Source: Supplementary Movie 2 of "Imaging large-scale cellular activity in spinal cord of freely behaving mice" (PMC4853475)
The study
The authors develop two-photon and miniaturized one-photon fluorescence microscopy to record calcium activity of neurons and astrocytes in the spinal cord of behaving mice, and compare it across cutaneous stimuli, behaviours and anaesthesia.

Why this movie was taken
It records dorsal horn neurons around an episode in which an awake, unrestrained mouse grooms its own hindquarters. Wild-type mice were injected at the L4-L5 vertebra level with AAV9-CaMKII-GCaMP6f, a calcium sensor that brightens when calcium rises, and imaged through a spinal window with a miniaturized one-photon microscope mounted on the back. The top panel is labelled dF/F (fluorescence change relative to baseline); the bottom panel is labelled Raw (grey) with dF/F in magenta. The clock reads 0 s in the first frame and 2 s in the last usable one. Scale bar 100 µm. The frames carry no label for when grooming starts or stops.

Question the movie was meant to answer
Does calcium in labelled dorsal horn neurons change around hindquarter grooming, and if so, when and where in the field of view?

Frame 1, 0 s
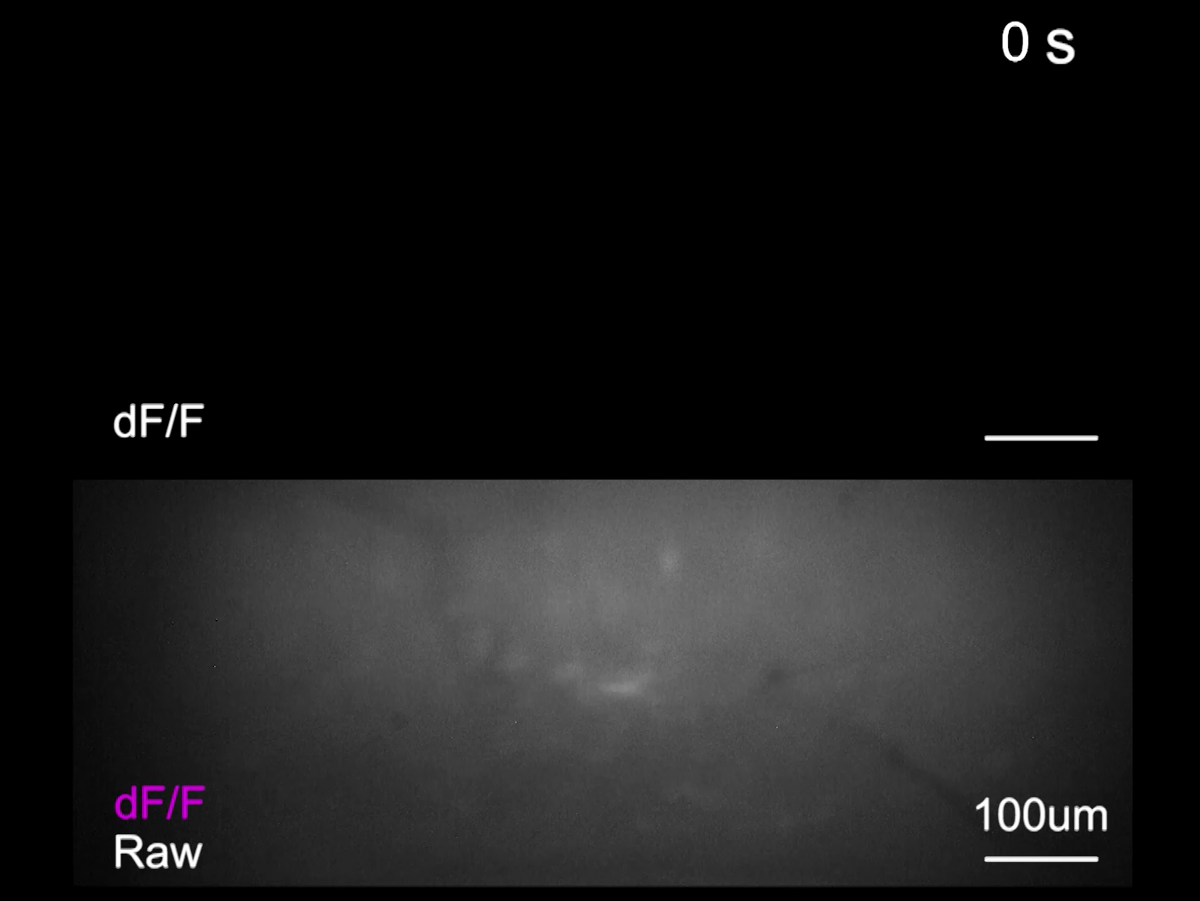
The dorsal horn is the spinal cord's first relay for skin sensation. Sensory fibres from the hindlimb and hindquarters release glutamate onto local neurons at lumbar levels, where inhibitory interneurons and descending brain pathways set how strongly those neurons respond. When enough input arrives, the neurons depolarize and fire, and calcium enters through voltage-gated channels and NMDA receptors. GCaMP6f binds that calcium and brightens within tens to hundreds of milliseconds, then dims more slowly as pumps clear it. Vectors with the CaMKII promoter have been used to label excitatory dorsal horn neurons (PMC10030868), but rat dorsal horn carries CaMKIIα protein at similar levels in excitatory and inhibitory neurons (PMC5869946), so some labelled cells may be inhibitory. Grooming should combine touch and pressure on the skin with posture, movement and descending commands, so the experiment asks whether this self-generated behaviour recruits these cells, and which ones.

At 0 s the labelled population shows no calcium rise above baseline: the dF/F panel is empty and the overlay adds nothing to the raw image. Resting sensor fluorescence still reveals a compact, roughly soma-sized spot and a brighter elongated structure about 50 µm long, perhaps a neuron with its proximal processes or overlapping cells, amid diffuse out-of-focus neuropil. The faint dark lines are probably blood vessels. Such baseline brightness reflects sensor expression and resting calcium, so it does not identify active cells, and sparse firing below the display threshold could go unseen.

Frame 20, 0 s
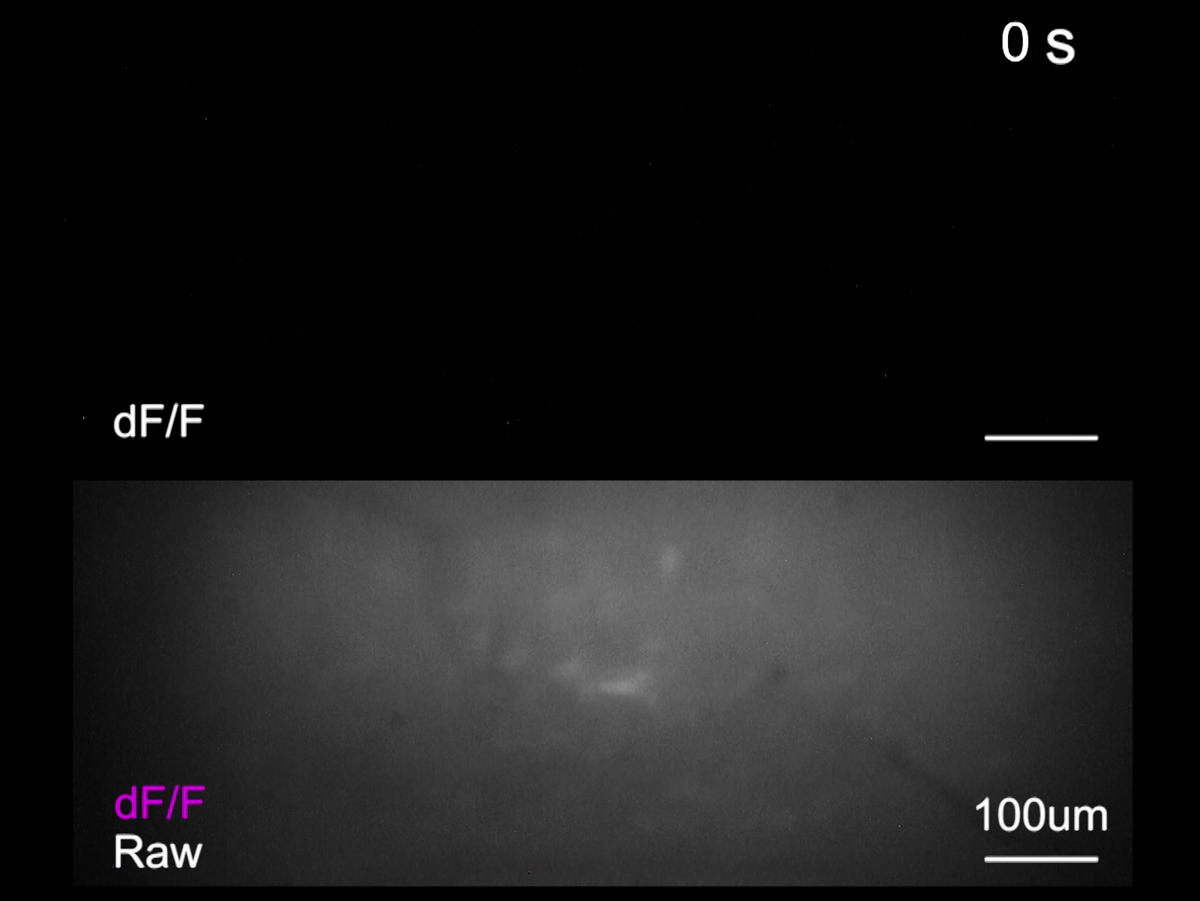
The labelled dorsal horn neurons stay at baseline: none shows a calcium rise above the display threshold while the clock still reads 0 s. The dF/F panel gains only isolated specks far smaller than a soma, which are detector noise, and the compact spot and the elongated structure keep their resting brightness to within about 1%.

This quiet suggests that excitatory drive, from skin or from descending pathways, is not yet strong or synchronous enough to load many of these cells with calcium. GCaMP6f would probably report a burst of spikes within this interval, but single spikes or subthreshold synaptic input could be missed. No grooming label is on screen, so this stillness probably precedes the behaviour, as far as the scoring can be trusted. It also provides a stable reference: the tissue shifts by no more than about 2 µm, so a later rise confined to particular cells would be hard to blame on movement alone.

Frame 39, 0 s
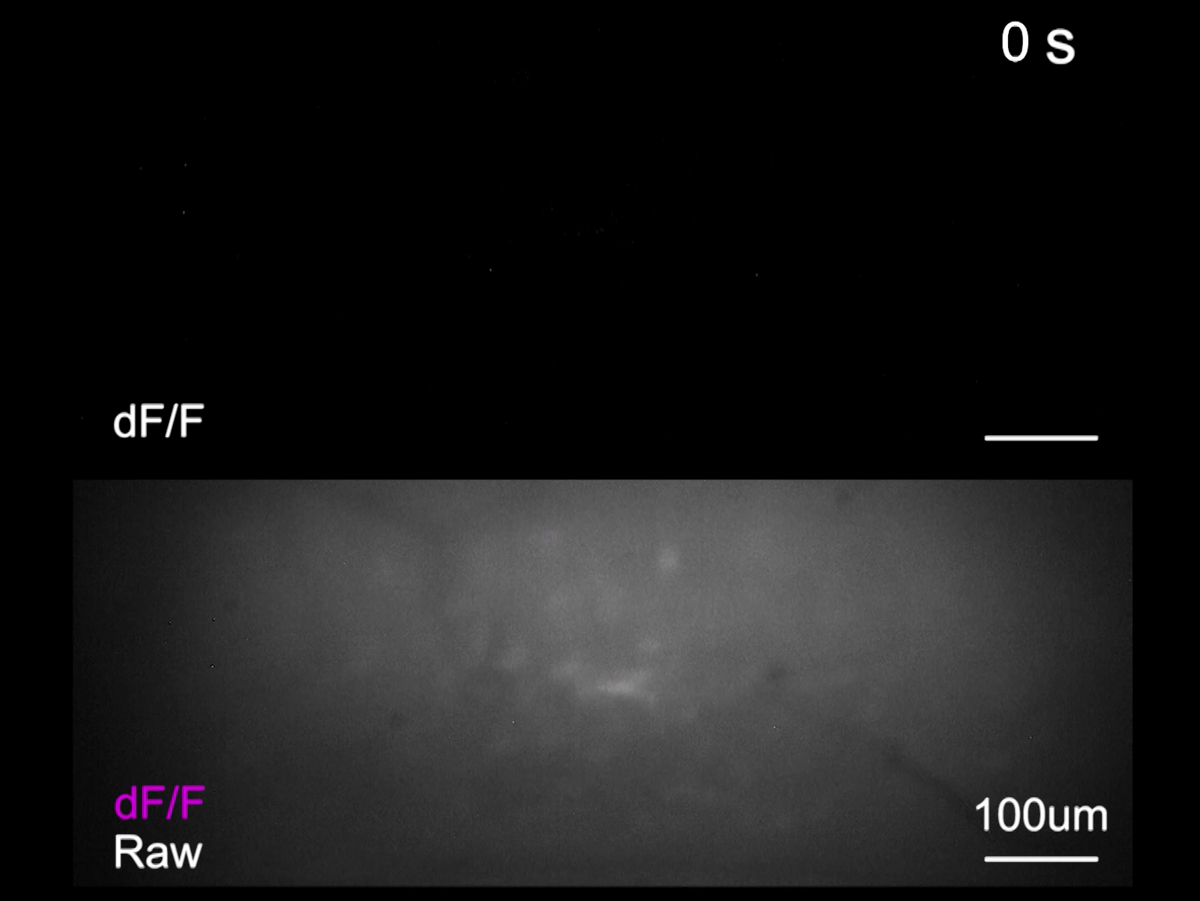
A few labelled dorsal horn neurons are starting to take up calcium by the end of this interval, although the dF/F panel shows no soma-sized signal yet. Raw fluorescence rises about 4-6% above rest at the near end of the elongated structure and in somata close to it, including a group just below. The compact spot and the diffuse tissue farther away stay within about 1% of rest. The faint specks that recur in dF/F along the elongated structure are therefore probably the first sign of this rise, although tissue movement of 1-2 µm may add to the flicker at its bright edge.

So small and local an increase fits a little extra spiking in a few cells, with most of the population still held below threshold by local inhibition or a lack of strong drive. No grooming label is on screen. Descending commands or input from changing posture could supply this early drive, but the movie reports neither.

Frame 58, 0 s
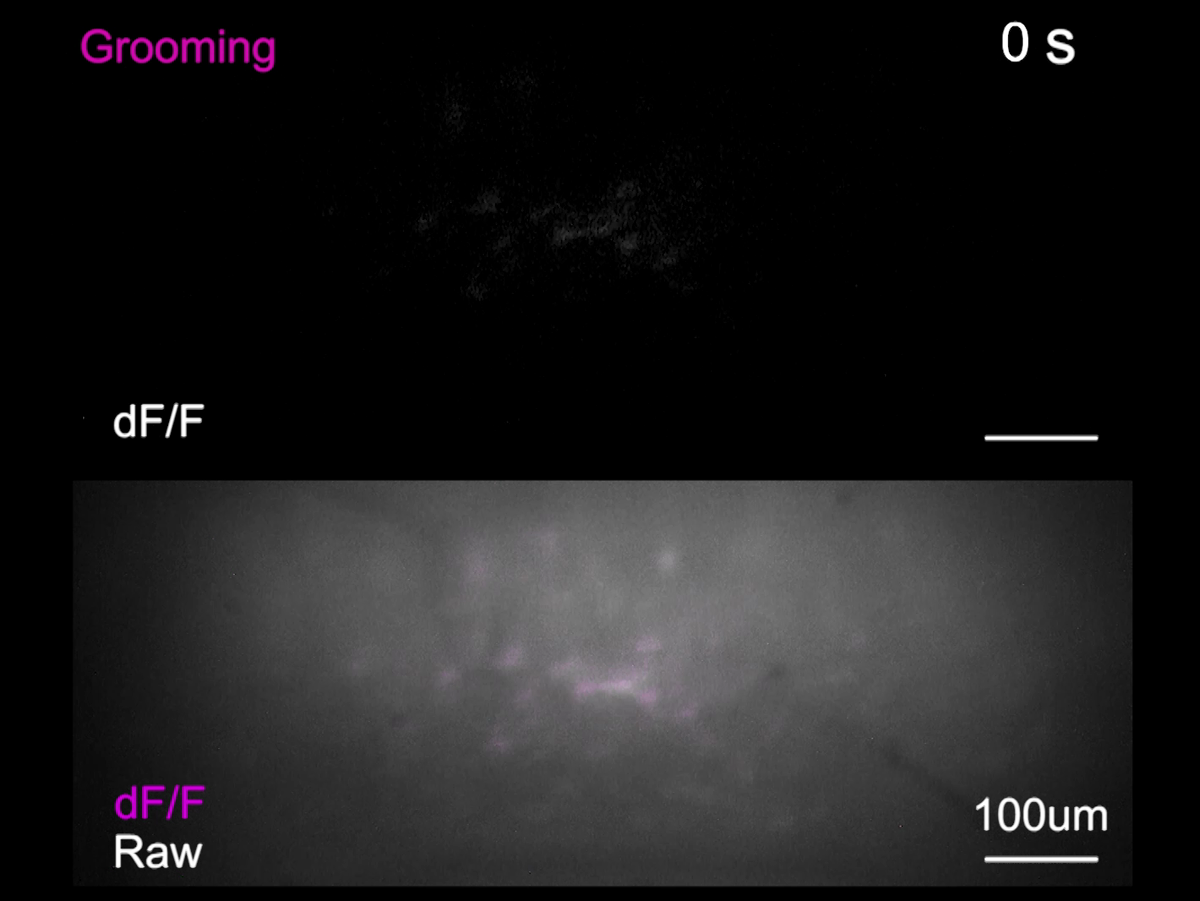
A subset of labelled dorsal horn neurons is now loading with calcium, as expected if excitatory drive has become strong enough to make them fire together. GCaMP6f dF/F first strengthens along the elongated structure, then grows at several soma-sized spots within about 150 µm, with fainter, blurrier signals farther away, perhaps deeper cells or neuropil. Raw fluorescence stands roughly 20% above rest in this central group and about 10% in the compact spot and surrounding tissue. The tissue moves only 1-2 µm, so recruitment is selective and movement or a general brightening explains it poorly.

A "Grooming" label appears near 0.9 s, roughly a quarter of a second after the first weak rise at the central cells. Descending commands, or input from posture and limb movement as the mouse prepares, could produce that lead, but so could imprecise behavioural scoring. Skin contact probably adds drive afterwards. The gradual climb fits repeated spiking adding calcium faster than pumps remove it, blurred by sensor kinetics.

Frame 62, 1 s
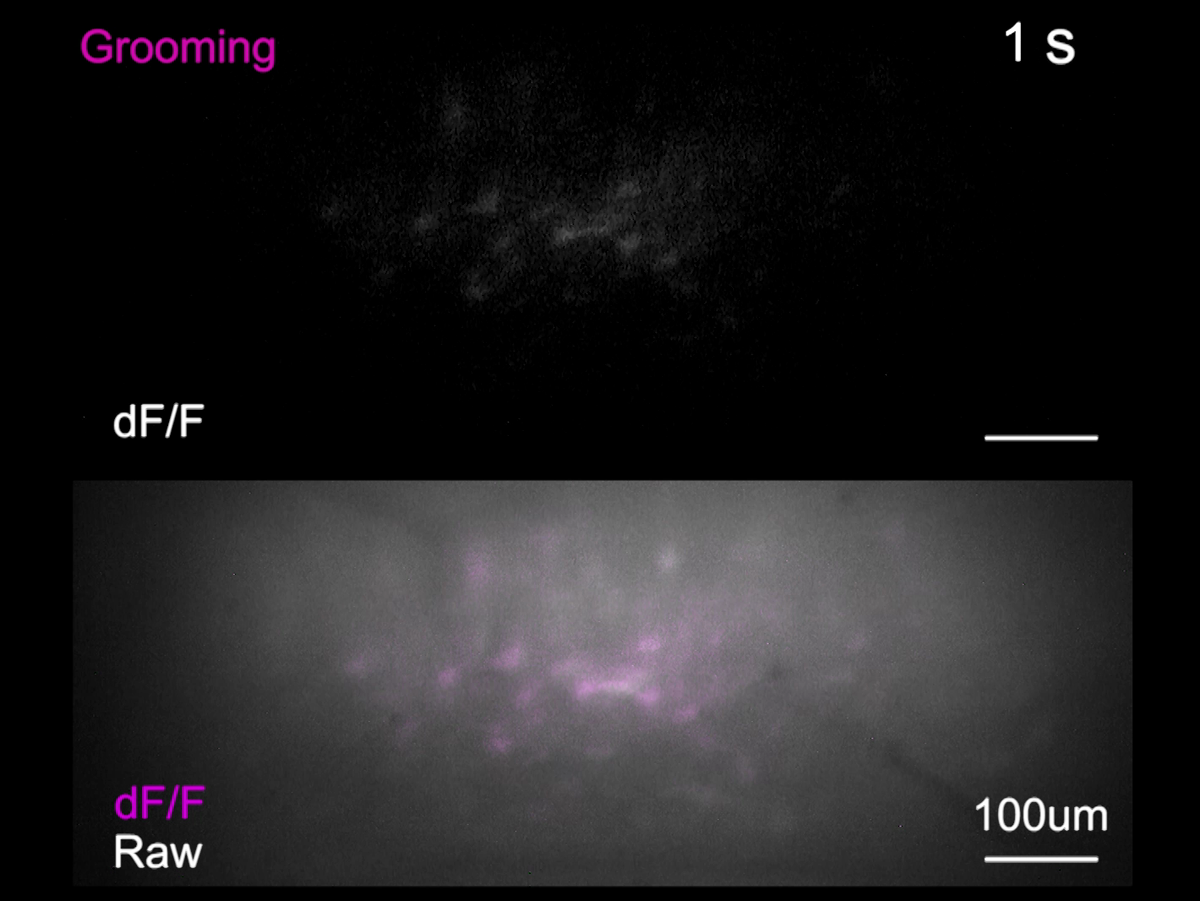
Grooming is now engaging a wider set of dorsal horn neurons, while the cells recruited first keep accumulating calcium. GCaMP6f dF/F climbs at the elongated structure and its soma-sized neighbours, and weaker spots emerge more than 200 µm away on both sides. Raw fluorescence reaches about 30% above rest in the central cells and about 20% in the farther ones. No early responder drops out, so calcium entry is still outpacing clearance, probably because the cells keep spiking.

The dorsal horn maps the skin, so wider recruitment could mean that grooming stimulates more skin, or that local excitatory connections and descending input bring in further cells. It need not be a travelling wave: weakly driven cells may simply cross the display threshold later.

A diffuse rise also fills in between the spots, strongest on one side of the elongated structure. It probably mixes dendrites and axons with out-of-focus cells, which one-photon imaging cannot separate. The compact spot gains only about as much as this diffuse background, so even the broader response remains selective.

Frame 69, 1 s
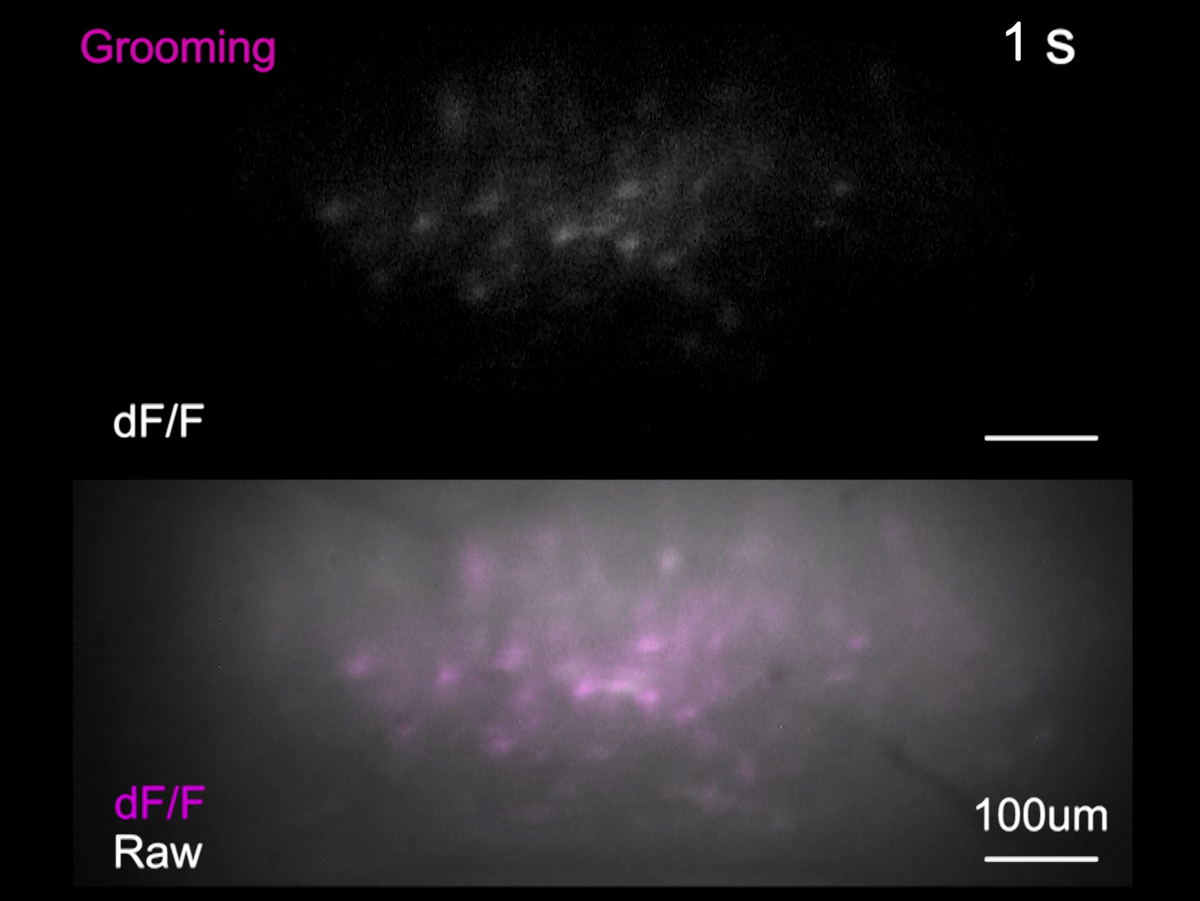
The dorsal horn response is now shifting from recruitment of a central group toward broader activity, with individual neurons following different calcium time courses. During labelled grooming, raw fluorescence in the early cells around the elongated structure almost levels off, about 20-33% above rest, while outlying cells more than 200 µm away, and a cell below the main group, keep rising. In the early cells calcium entry and clearance may be nearing balance, whereas the later cells are still accumulating calcium. They may receive delayed input as grooming touches new skin, or weaker drive that takes longer to register. The dF/F panel follows the raw signal by about 0.1 s, as if smoothed in time, so the early cells still brighten there.

The elongated structure strengthens mainly at its ends, which favours two or more cells or compartments over one uniformly active process. Diffuse signal between the spots also grows, probably from active neuropil and out-of-focus cells. The compact spot rises no more than that background, so recruitment remains selective.

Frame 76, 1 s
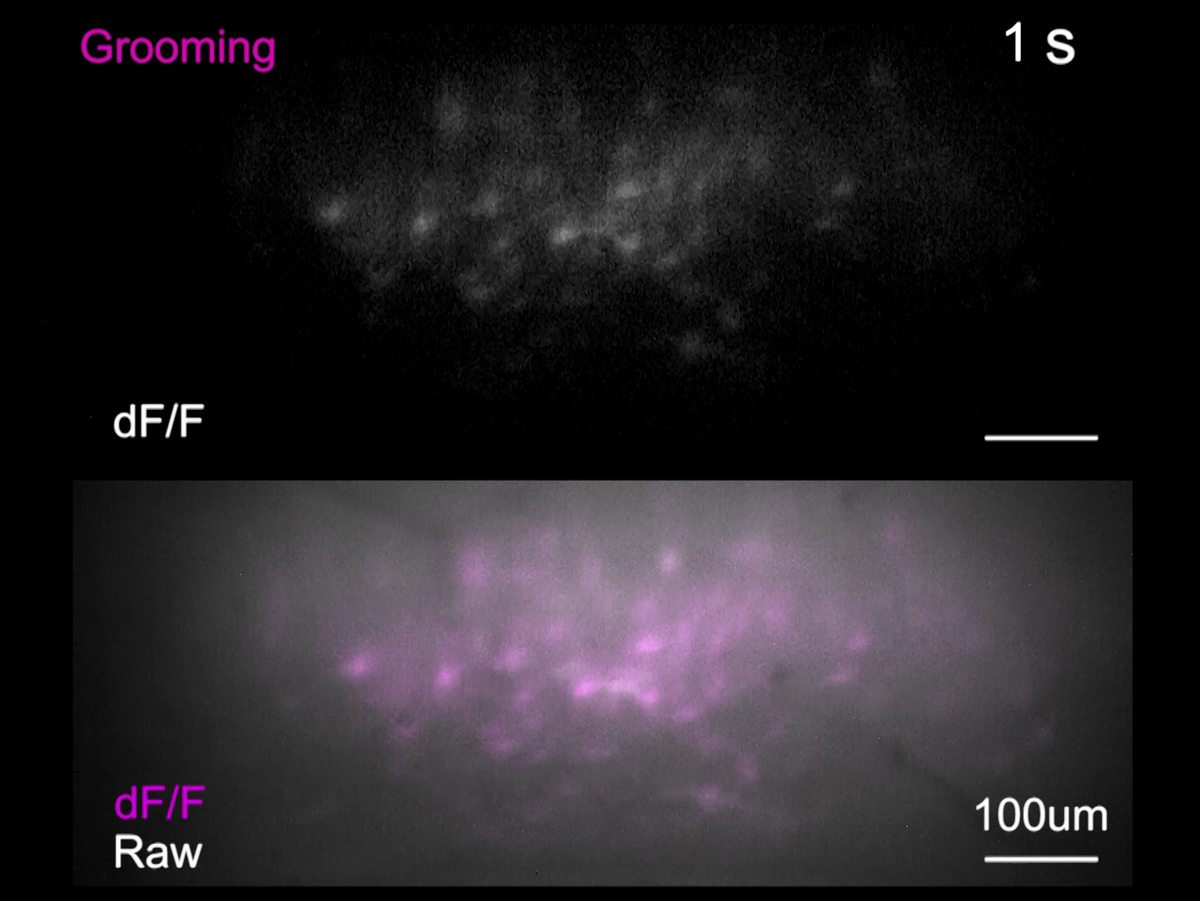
Dorsal horn activity is spreading into the tissue between the cells, while individual neurons follow separate calcium courses. During continued grooming, diffuse GCaMP6f signal climbs gradually across most of the responding region, probably as labelled dendrites, axons and deeper somata load with calcium. The two outlying neurons on one side and a cell below the main group rise most, reaching 33-42% above rest in the raw signal, so they are probably still firing and accumulating calcium.

The early responders around the elongated structure gain only a few percent, and the spots just below it stay level. None clearly fades, but with haze adding light over them, their own calcium may be flat or slightly falling. Sensory adaptation, local inhibition or a shift of contact to other skin could each restrain their drive; the movie cannot separate these. The compact spot gains only what the surrounding haze could explain.

The tissue shifts sideways by roughly 2 µm around this time and the broad gain is graded across the field, so movement may contribute to the haze. It explains the divergence between neighbouring cells poorly.

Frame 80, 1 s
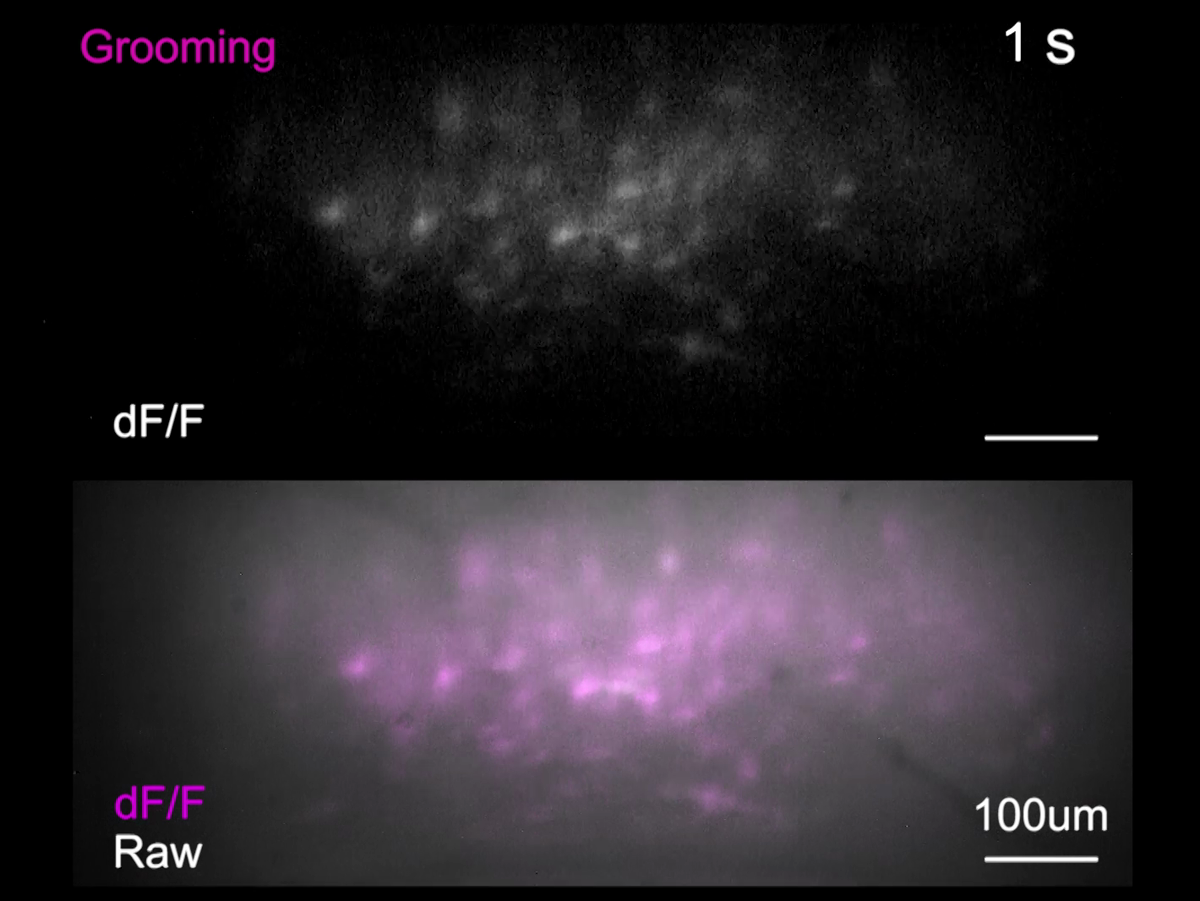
Dorsal horn activity is entering a second, much steeper rise that begins at the end of this interval. Raw GCaMP6f signal, nearly steady for a few frames, steps up across the whole field by about 4% of its brightness in a single frame near 1.3 s. The early cells, the outlying neurons and the cell below the main group all climb together, which fits a synchronous increase in drive during grooming, perhaps renewed skin contact or a phase of the movement that recruits the whole region. Calcium entry has therefore not come into balance with clearance in the brightest neurons.

The diffuse signal rises too, out to the dim margins where no cell is visible. Labelled dendrites, axons and deeper cells probably contribute, with their light scattered widely. The near-uniform step also leaves room for a focus shift, although a vessel's shadow keeps its contrast. No early responder fades, and the spots below the elongated structure rise with the rest.

